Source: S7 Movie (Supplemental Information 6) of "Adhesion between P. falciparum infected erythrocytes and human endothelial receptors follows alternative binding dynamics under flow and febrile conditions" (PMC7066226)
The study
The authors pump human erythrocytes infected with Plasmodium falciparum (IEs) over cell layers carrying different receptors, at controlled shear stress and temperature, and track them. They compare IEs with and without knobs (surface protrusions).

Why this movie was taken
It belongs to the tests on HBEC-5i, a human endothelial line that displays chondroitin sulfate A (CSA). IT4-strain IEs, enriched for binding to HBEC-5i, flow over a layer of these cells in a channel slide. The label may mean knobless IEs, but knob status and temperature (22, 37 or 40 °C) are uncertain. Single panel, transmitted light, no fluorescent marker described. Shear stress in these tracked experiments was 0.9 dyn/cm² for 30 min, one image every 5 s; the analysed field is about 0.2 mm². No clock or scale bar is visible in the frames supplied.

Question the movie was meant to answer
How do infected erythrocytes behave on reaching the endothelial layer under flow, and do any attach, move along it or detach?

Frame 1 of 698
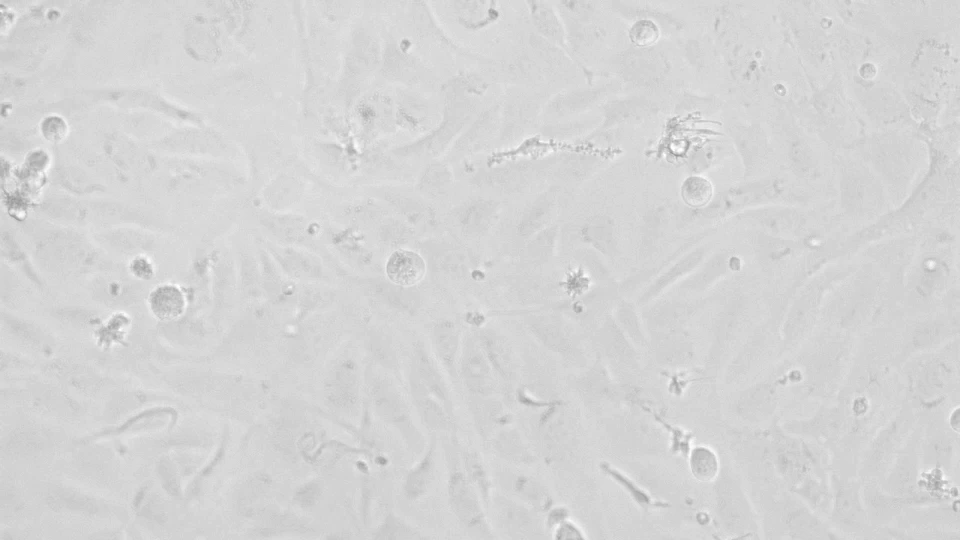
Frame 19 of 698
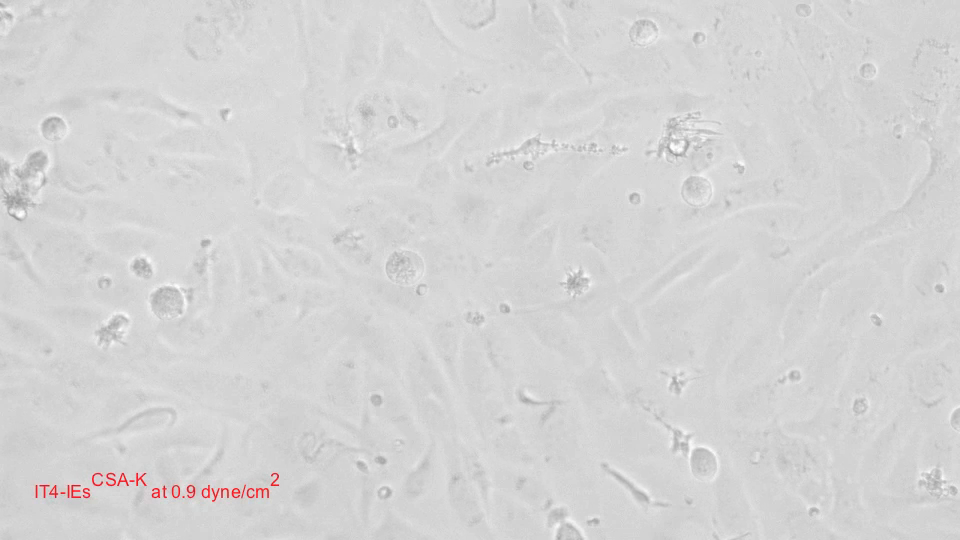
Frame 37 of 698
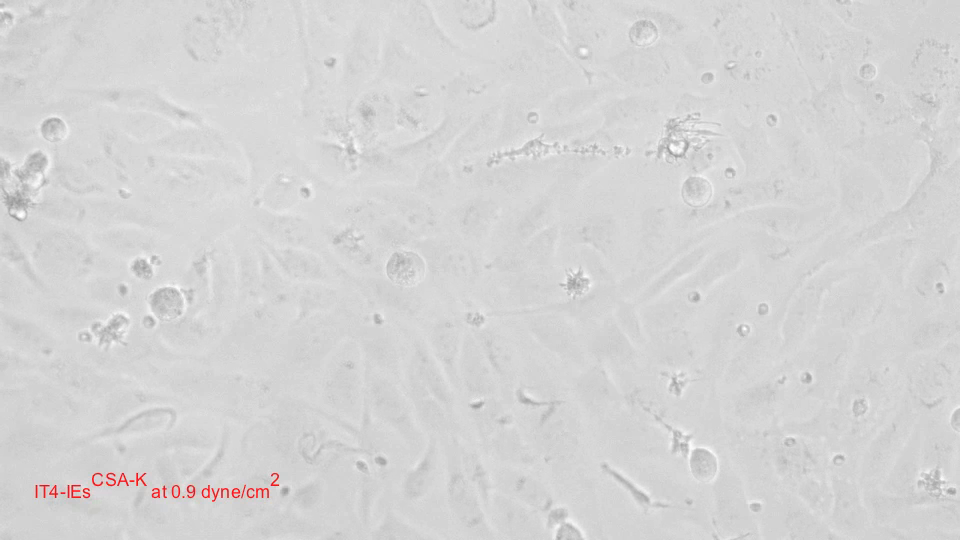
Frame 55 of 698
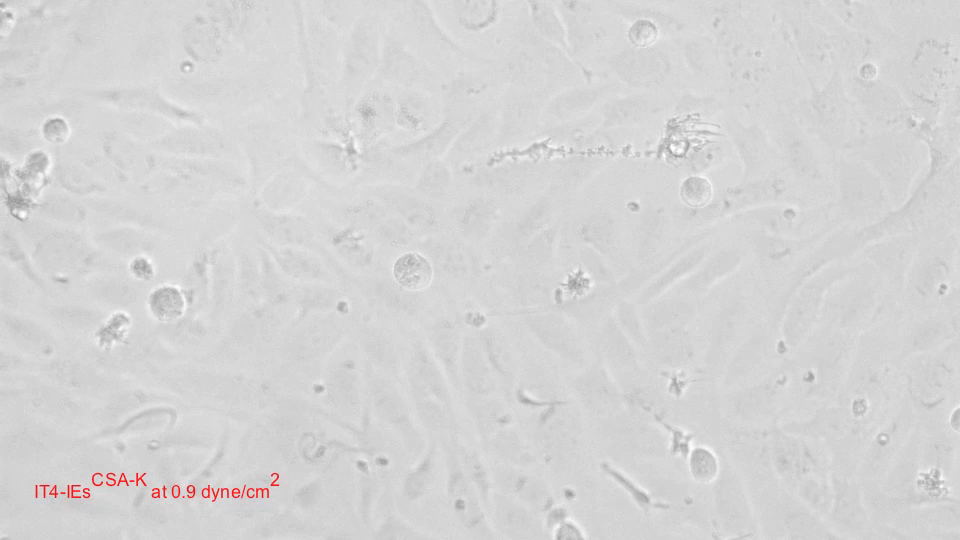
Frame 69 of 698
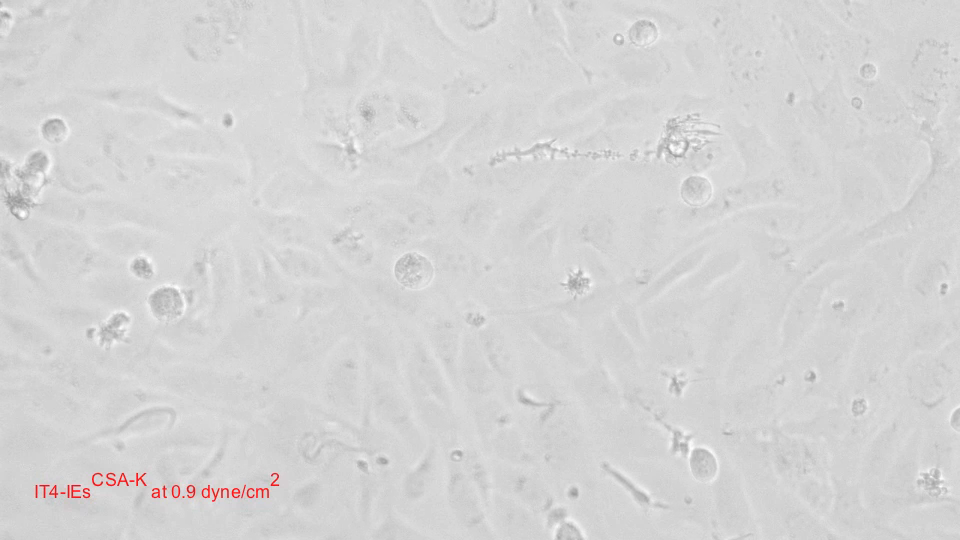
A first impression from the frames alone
Moving IEs become denser about as much as they slow, so their flux may be nearly constant. Seen, from my earlier measurements: about 20 moving IEs per image with steps near 110 µm early, and about 45-50 with steps of 35-65 µm later. The product of number and step is about 2200 early and about 1600-3250 later, which overlaps. Inference: slowing alone could explain most of the crowding, without the larger supply I proposed. A simple fall in flow at unchanged cell concentration would lower the flux, so a preserved flux points to longer residence beside the wall through bonds, settling or both. Possible causes include changing IE adhesiveness during the run, cells settling closer to the wall, or a changing endothelial surface.

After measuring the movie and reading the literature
Flow steps, not stickiness, probably slow infected cells
Averaged over eight flow cycles of about 2.6 minutes, roughly the same number of infected red cells crossed the field because crowding offset slowing, but most of the slowing came in abrupt field-wide steps that look like changes in pumped flow, although flow itself was not measured.

No flow record, beads, uninfected cells or soluble CSA accompany this movie, so causes below are inferred. The label reads IT4-IEs CSA-K at 0.9 dyne/cm2. Infected cells stream rightward beside the endothelial layer.

The first reader proposed that crowding and slowing balance, leaving flux nearly constant, and that this points to longer residence through bonds or settling. I removed duplicates and measured cell shifts against time-shuffled pairs; synthetic cells were recovered.

The balance exists on one time scale. Over eight flow cycles, count rises from 26 to 59 while crossings per image show no trend (1.62 to 2.81), and count scales as speed to the power -0.90. Inside cycles, count hardly responds to speed (elasticity -0.02, 174 pairs). In the single clear near-stall, crossings fall from 2.48 to 0.28 per image, later reaching 3.33; count rises only modestly. At matched speed, crossings roughly double during the run. So slowing alone does not explain the crowding. Flat averages may be partly chance, because later cycles contain more slow time.

Most slowing is stepwise. Eight disturbances recur every 29-34 images (P 0.002), and the two halves of the field agree in 37 of 43 confident windows, or 46 of 64 if all are kept. The knobby partner movie has 15 bursts with gaps of 27-29 images. The paper used an ibidi pump with a two-reservoir unit for unidirectional flow, so reservoir switching is the natural cause of the regular events. Steps inside cycles need uneven flow as well.

One measurement goes against a pure flow-step account: fast-phase speed drifts down by about 20-25%, from near 150 to 106-118 px per image. Pump drift, settling or weak bonds could each do this. Yet after near-arrest the cells return to about 118 px, and fast motion persists in all eight cycles, which is hard to reconcile with adhesion as the main cause.

Settling onto the floor is the simplest source of the growing wall population, but inlet supply is not excluded. Blurred cells gave no flow reference.

The paper reports static binding and bound counts on HBEC-5i, not passing speed, flux or switching, in the passages and figures examined. The nearest independent paper opened, PMC6269544, follows single-cell flipping and rolling.

Verdict: the observation holds only as cycle averages; bond residence is not supported; the speed steps are probably instrumental. Counts of passing cells here depend on pump phase and elapsed time.

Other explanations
1. Growing adhesiveness or changing endothelium as main cause. For: gradual part of slowing, upper quartile 147-152 to 106-118 px/image; inverse cycle averages. Against: near-arrest at frames 571-583 is followed by a median of 118 px at 633-657; halves step together. As main cause 0.1; as contributor to the gradual part 0.3.
2. Rising supply from the inlet rather than settling. For: flux doubles at matched speed. Against: nothing direct. 0.3.
3. Nearest-neighbour artefact. Against: shuffled-time control and synthetic test. 0.03.
4. Detection or focus drift causing the count rise. For: focus varies. Against: rise at all 4 thresholds. 0.05.
5. Transient bonds in slow flow. For: in the one near-stall focused cells shift 3-5 px per image while blurred cells are in new places. Against: the speed gradient near a wall predicts the same. Cannot tell.
6. Chance balance: flat averages arise because later cycles contain more slow time. Not separable from a settling-limited flux with 8 cycles. 0.5.

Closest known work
PMC7066226 (source, opened): same movie; bound counts, not passing flux. PMC6269544 (passages opened), nearest independent paper: speed of single infected erythrocytes flipping and rolling over dermal endothelium; no crowding or flux over a run. PMC12466968 (passages opened): same pump family in unidirectional mode; no switch transients in passages read. PMC9229591 and PMC9312500 (abstract openings only): red-cell sedimentation in a driving syringe, different device. What is left as new: only the description of flow-cycle speed steps and growing wall population in this one movie, a technical caution.

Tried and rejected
Blurred-cell tracking as a flow gauge: no coherent nonzero shift. Apparent freezes at images 64, 97, 130: re-encoded duplicates, removed. Three-band speed comparison: correlations only 0.19-0.42 because failed estimates were kept; repeated with two halves and a confidence filter, both results given. A check failed on an index error and was rerun. Saturated views unused. Within-cycle flux elasticity of 1.01 is partly built in, since flux contains speed; count elasticity is the informative figure.

